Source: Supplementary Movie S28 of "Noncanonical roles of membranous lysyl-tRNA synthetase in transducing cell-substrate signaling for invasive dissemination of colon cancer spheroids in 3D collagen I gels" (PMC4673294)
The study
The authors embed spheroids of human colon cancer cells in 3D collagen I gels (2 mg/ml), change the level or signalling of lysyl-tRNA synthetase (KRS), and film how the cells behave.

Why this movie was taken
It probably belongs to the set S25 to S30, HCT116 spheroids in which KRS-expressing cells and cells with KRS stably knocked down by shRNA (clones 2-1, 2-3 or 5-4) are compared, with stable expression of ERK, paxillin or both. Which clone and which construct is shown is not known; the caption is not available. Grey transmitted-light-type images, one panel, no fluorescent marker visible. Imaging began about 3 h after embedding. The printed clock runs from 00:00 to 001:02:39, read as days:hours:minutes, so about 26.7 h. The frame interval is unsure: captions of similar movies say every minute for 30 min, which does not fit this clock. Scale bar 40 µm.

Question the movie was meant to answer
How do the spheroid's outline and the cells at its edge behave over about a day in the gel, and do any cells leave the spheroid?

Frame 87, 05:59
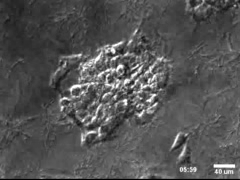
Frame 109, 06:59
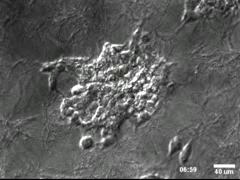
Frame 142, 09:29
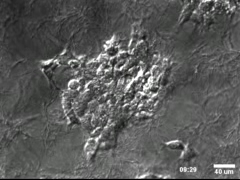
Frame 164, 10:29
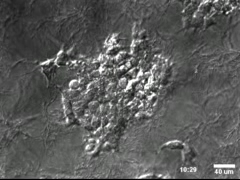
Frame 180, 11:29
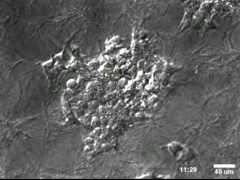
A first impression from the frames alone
A strip of edge cells opens a gap that neither heals nor breaks free for about 20 hours. Seen: a ragged margin at 03:29 to 04:59 becomes a strip arching over a smooth space by 05:29 to 05:59. The lower tether thins and releases by 10:29, yet the arch persists and its cells round up, re-spread and sharpen to 001:02:59. The space changes shape but remains. Known: many gaps in epithelial sheets close within hours by crawling or actomyosin purse-string. Inference: outward grip on collagen and junctional tension may be balanced, making a metastable state just before escape. A plug of dense collagen or a thin invisible lamella in the space would also prevent closure.

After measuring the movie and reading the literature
A gap beside a spreading tumour spheroid persists
In one film, a strip of colon cancer cells moving out from a spheroid in collagen left a hole about 30-40 micrometres wide that was still there about 20 hours later, although for two pictures in between it was almost lost from view.

The mechanism is untested: nothing here measures tension, actin or depth, and the cut that would decide cannot be made on a film.

What is seen is one gap beside one spheroid. The film is probably S27, shKRS5-4 + ERK1, judged by its match to a row of Figure 5E and by file number. The spheroid more than doubles its projected area in about six and a half hours, then levels off. During the fast phase a strip of edge cells moves out at the upper left. It crosses bare gel, then leaves a smooth space behind it by about 05:29. The gap is therefore real; drift is under one pixel then, and images are 30 minutes apart.

From 06:59 to the end the gap is present in 38 of 40 images. In the other two, at 11:29 and 11:59, it is nearly lost and streaks cross it. A thin sheet, stretched fibres and a focus shift cannot be told apart, so continuous opening is not shown. The lower border, thin near 10:29, is occupied again later, as far as the eye can tell.

The first reader proposed a balance of traction and junction tension. A plainer account is that cells failed to complete their exit and then everything slowed: image change falls in all five cell regions measured outside the gap. Two results count against that account. Empty gel also changes less, so some of the fall is imaging; and the gap already persisted while the arch was most active. Slowing can thus explain only the later hours. Vacated collagen that cells do not re-enter is a further possibility: the gap looks like gel, with faint arcs, and in S29 such arcs remain after cells leave. I hold the slowing account at about even odds.

Other films, by eye, show gaps or loops in three of three disseminating spheroids and none in two static controls. Persistence is variable: in S29 one loop detached within about four hours, one lost a side, one lasted about 17 hours, and none stayed enclosed to the end.

The parts of the source paper read score dissemination only. Cell-bounded gaps that stay open for more than a day are known from MDCK sheets over non-adhesive spots, and spontaneous contractile holes from muscle sheets. What remains new is one unexplained example in collagen, of low interest until an arch is cut or imaged in depth.

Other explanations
1. Balanced outward traction and junction tension, metastable before escape (first reader; about 20%). For: the gap persists while the arch is still active, enlarges slowly, and a leftward spike sharpens late. Against: no recoil, traction or actin test; activity also declines far from the arch; in S29 one comparable arch did escape, which fits or opposes metastability equally.
2. Matrix that cells do not re-enter (compacted, tracked or poorly adhesive; about 20%, overlaps with the best guess). For: gel-like texture and faint arcs in the gap; in S29 similar arcs stay after the arch has left. Against: cells crossed this spot before (frames 66-82), and perhaps again at 11:29; the spot is slightly rougher after than before (5.8-8 against 4.4-6.3).
3. Thin sheet across the gap, below contrast or out of focus (about 10% for most of the time; about even odds for 11:29-11:59 against stretched fibres or focus shift). For: streaks then; mean grey of the gap (57-66) is not identical to reference gel (normalised 70), though the uneven DIC background can do that. Against: smooth texture before and after.
4. Splice or drift artefact: rejected.

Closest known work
Nearest: PMC4309897 (opened). Keratinocytes always close 100 um non-adhesive gaps and close 150 um ones in about 20%; MDCK do not close 100 um gaps after about 40 h; laser ablation or blebbistatin relaxes partly closed edges. Same: cell-bounded gaps that stay open for a day, with closure depending on contractility, junctions and size. Differs: patterned 2D sheets, larger gaps, non-adhesive floor.
PMC10008632 (opened): contractility opens holes in smooth-muscle sheets. Same: spontaneous hole. Differs: 2D, other cells, holes lead to retraction and clusters.
PMC4673294 (source, opened): pictures it without comment in the parts read.
PMC4510701 and PMC12527913: seen in search results only, not opened.
Left as new: one example, at one collagen-embedded tumour spheroid, of a spontaneous gap of about 35 um, with no mechanism.

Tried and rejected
Simple texture threshold leaked and fragmented; replaced by opening inside a limiting box at three thresholds. 'The arch only encloses matrix never touched by cells': rejected, the strip crossed it. 'Such arches always persist': rejected by S29. 'Slowing alone explains it': weakened, since the gap also lasts through the arch's most active hours. Splice or drift: rejected. A smooth ring in the neighbouring cluster from about frame 228 to the end may be a cell or vacuole and was not counted.

